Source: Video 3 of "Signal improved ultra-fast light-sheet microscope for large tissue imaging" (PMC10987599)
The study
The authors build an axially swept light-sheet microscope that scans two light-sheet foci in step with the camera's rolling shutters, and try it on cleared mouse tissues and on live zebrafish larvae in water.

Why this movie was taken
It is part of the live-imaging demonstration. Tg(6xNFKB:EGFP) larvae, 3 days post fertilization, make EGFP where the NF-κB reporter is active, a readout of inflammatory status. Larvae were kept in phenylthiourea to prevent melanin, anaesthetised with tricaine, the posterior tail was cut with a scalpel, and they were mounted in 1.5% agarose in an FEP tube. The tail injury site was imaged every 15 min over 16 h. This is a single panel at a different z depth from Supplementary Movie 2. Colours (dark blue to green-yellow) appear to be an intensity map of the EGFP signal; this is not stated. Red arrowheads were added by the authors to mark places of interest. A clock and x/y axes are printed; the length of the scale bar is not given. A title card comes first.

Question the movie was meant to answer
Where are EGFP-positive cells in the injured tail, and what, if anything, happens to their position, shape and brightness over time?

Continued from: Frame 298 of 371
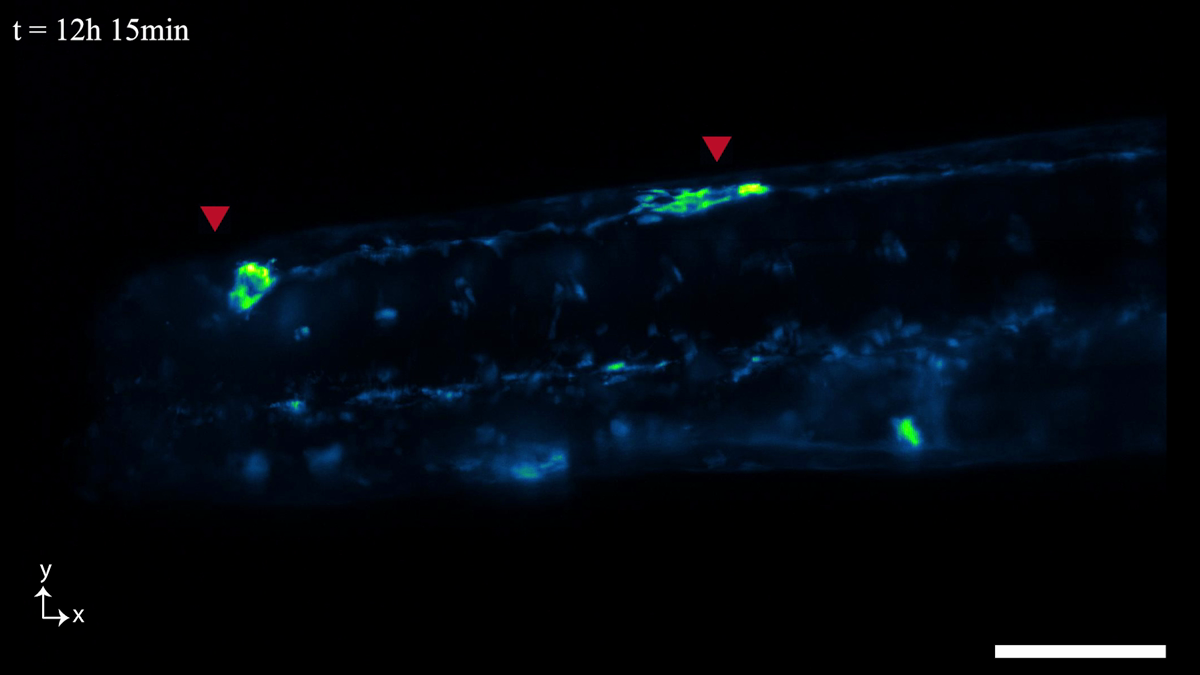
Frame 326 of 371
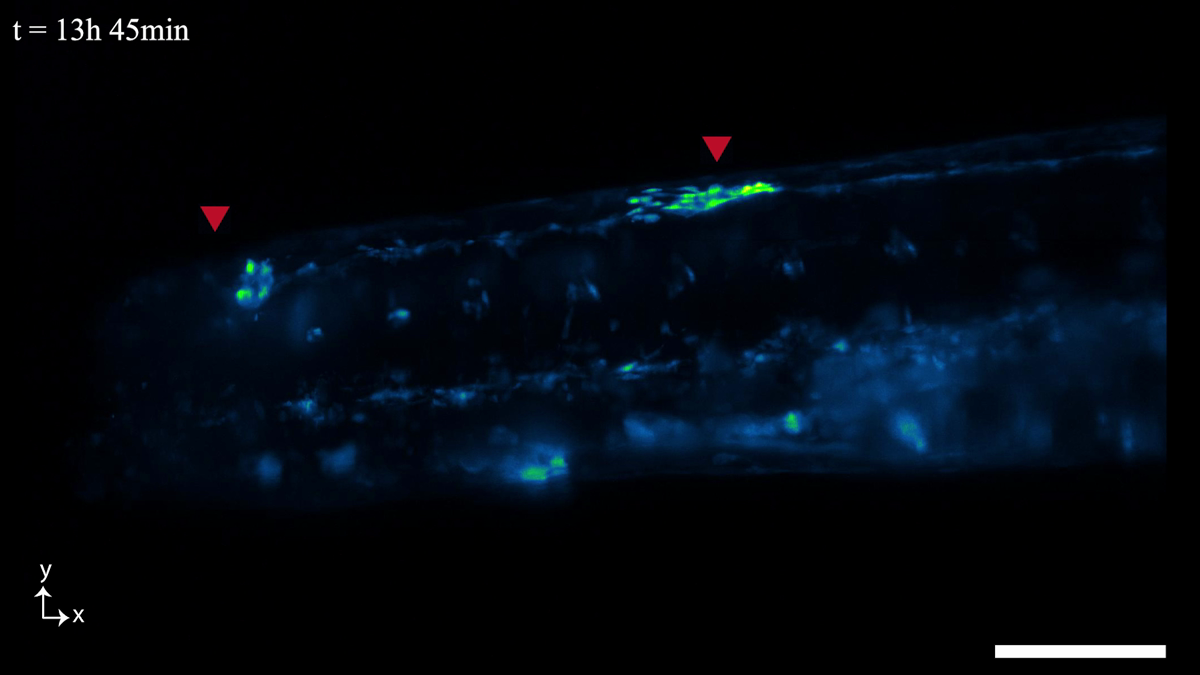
The stump body is losing reporter signal as its ring breaks up. From about 12h30 it fades by nearly half, leaving small compartments with two bright foci, while staying in place. It fades equally in the companion movie, including its depth view, whereas the spindle-shaped body holds its total signal at both depths. A changed optical section or bleaching alone therefore fits poorly. If this is a neuromast beside the cut, its positive cells may be dying, leaking EGFP or dispersing; NF-κB shutdown would act more slowly with stable EGFP.

The tail now shortens from its cut end: segmental cells near the stump shift headward about twice as far as those farther forward. The spindle-shaped body nevertheless lengthens at both ends, its hind mesh separating into finer streaks and its front cap thinning forward. Passive stretching, my earlier explanation, therefore fits poorly here; cells spreading along the strand or the cluster flattening is likelier.

The forward ventral cell brightens by 12h30, holds until 13h30, then dims and softens within 15 min as haze rises around it and a spot emerges tailward. It blurs at the companion depth too. Tissue shifting out of focus or swelling would explain both; lysis is possible, and migration between the spots is unproven.

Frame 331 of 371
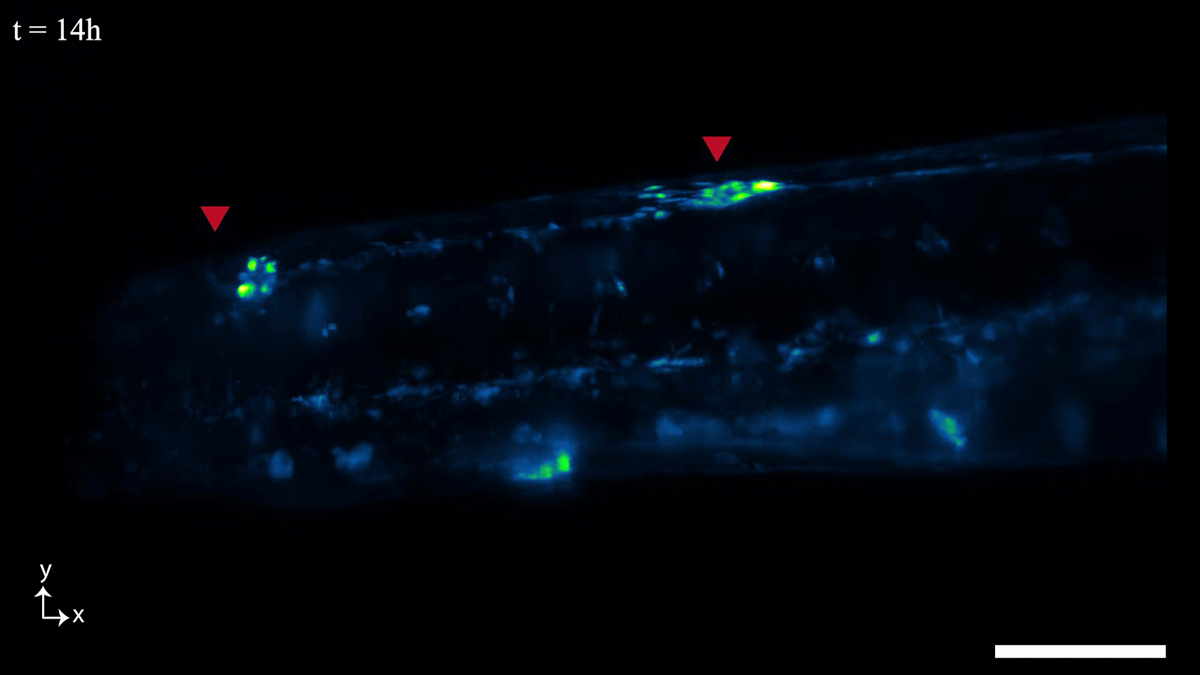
The deeper tail lurches headward within a single 15 min step, reversing the last interval's shortening. Segmental and band cells in the forward tail shift about twice as far as those nearest the cut, so the tail stretches. The stump body and large ventral patch barely follow. The spindle-shaped body follows only partly: its two ends move about a third as far as the tissue beside it and its middle about two thirds. Probably these structures lie in skin that is held while muscle and deeper tissue slide beneath, as lateral-line organs would, with the spindle-shaped body partly dragged along. Crawling cells would not be expected to stay back together.

The spindle-shaped body bunches headward and its front cap brightens, while part of its hind mesh is left behind, so its earlier lengthening was partly reversible, which weakens my idea of steady spreading. The stump body shows more separate foci around its dim centre, supporting a cell cluster.

The forward ventral cell sharpens again while carried headward, as the spot tailward of it vanishes and nearby haze thins. This argues against lysis and against migration between them; tissue moving through focus fits best. Recruitment to the wound remains absent.

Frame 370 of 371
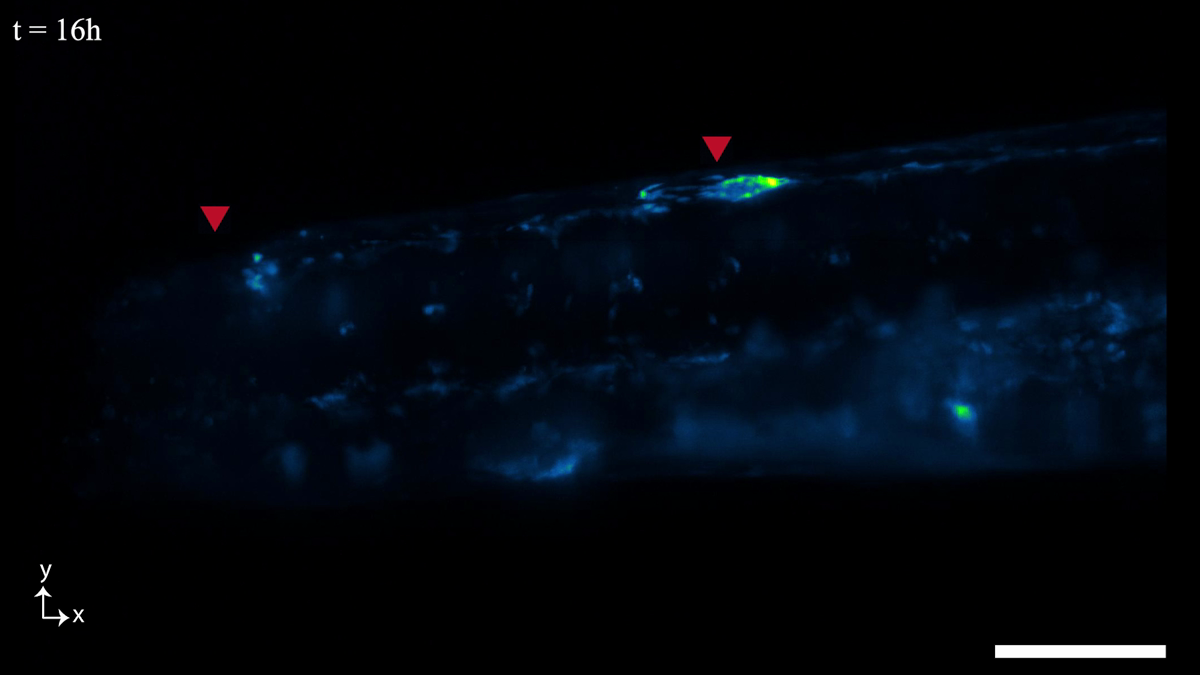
The deeper tail keeps sliding headward, now almost evenly: segmental cells near the cut move at least as far as those farther forward, so this is whole-tissue drift more than stretch. The stump and spindle-shaped bodies barely follow, supporting skin residence.

The stump body loses its bright foci and roughly two thirds of its signal over the two hours, ending as a dim, speckled cluster. The large ventral patch fades even more, while the spindle-shaped body dims by only about a fifth, so general bleaching can explain only part. The stump body fades just as much at the companion depth, so leaving this depth is no longer the likeliest explanation, although it lies near the edge of the imaged volume. Loss of its positive cells or their EGFP, by death, leakage or dispersal, is probable; NF-κB shutdown alone would be slow to show. The spindle-shaped body now has bright borders around dim compartments, consistent with a neuromast-like cell cluster.

The forward ventral cell blurs by 14h15, returns compact by 15h and persists, which rules out lysis. By 16h, positive cells have reshaped and changed brightness without visibly gathering at the wound; directed migration remains unsupported at this depth, and reporter-negative leukocytes remain untested.

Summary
NF-κB activity makes these cells produce EGFP. The reporter lags activation and persists, so it records recent history rather than moment-to-moment signalling. At 1 h the tail already held strong positive bodies on a thin strand, positive cells along the ventral band and patches in the ventral fin. Some of this signal probably predates the cut.

The stump pair merged by about 2h15, withdrew from the cut and became a dim-centred ring by 5h30. It rounded by 12h15, then broke into foci and lost most of its signal from about 12h30, ending dim and speckled at 16 h. The spindle-shaped body stayed on its strand while lengthening and opening into a mesh; it dimmed less, and by 16 h had bright borders around dim compartments. Most ventral and band-associated cells faded or disappeared, although one forward ventral cell vanished and returned. Faint signal along the cut margin faded within about 3 h, and the faint segmental tissue dimmed by about half between 3 h and 7 h. The tail stretched, shortened and drifted throughout; at 14 h the deeper tissue slid past the stump body, while the spindle-shaped body followed partly. No positive cells visibly gathered at the wound.

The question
The movie answers this partly. Positive cells lie on the strand, including at the stump, along the ventral band and in the ventral fin (frames 81 and 106). Shape change is clear: the stump body goes from paired block to ring to speckled cluster, and the spindle-shaped body becomes a mesh (frames 106, 168, 298 and 370). Brightness falls in most cells, for more than one reason. The companion movie at another depth still shows some cells lost here, so those moved in depth; the stump body fades at both depths, so its loss is probably real. The stump body moves headward, away from the cut, and tissue motion accounts for most other displacement, so directed migration is not shown. In other tail-cut larvae, macrophages arriving at the wound carry an NF-κB reporter from about 2 h [PMC12134371]; none are recognisable at this margin. With no uninjured control and no cell-type marker, the movie cannot establish recruitment, identity or injury-induced NF-κB activity.

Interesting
1. The two strand bodies resolve into compartmented clusters, and both lag behind deeper tissue late on, the stump body more completely. They may be lateral-line neuromasts rather than leukocytes. In other work an NF-κB reporter marks the mantle cells that encircle a neuromast, strongly so after severe neuromast damage [PMC12190914], which would give a ring with a dim centre. Confidence is moderate. Cross the reporter to neuromast and leukocyte markers, or label hair cells with a vital dye.

2. The strand is nearly continuous up to the stump at 2h15 but patchy there by 16 h, and the stump body loses its signal from about 12h30. Cells of the line nearest the cut could be retracting or dying; leaving the imaged volume is possible because the body lies near its edge. Confidence is low for the strand and moderate for loss at the stump. Image full stacks with a second interneuromast label and a death marker, beside uncut siblings.

3. The forward ventral cell disappears here around 6h30 and returns by 9h45, but stays positive in the companion movie meanwhile, so it moved through the imaged depth. A round band cell fades in both, so it could be dying or leaving. Confidence is high for the first and low for a biological loss in the second. Track whole volumes with a constitutive nuclear label, and use a destabilised NF-κB reporter to detect shutdown.

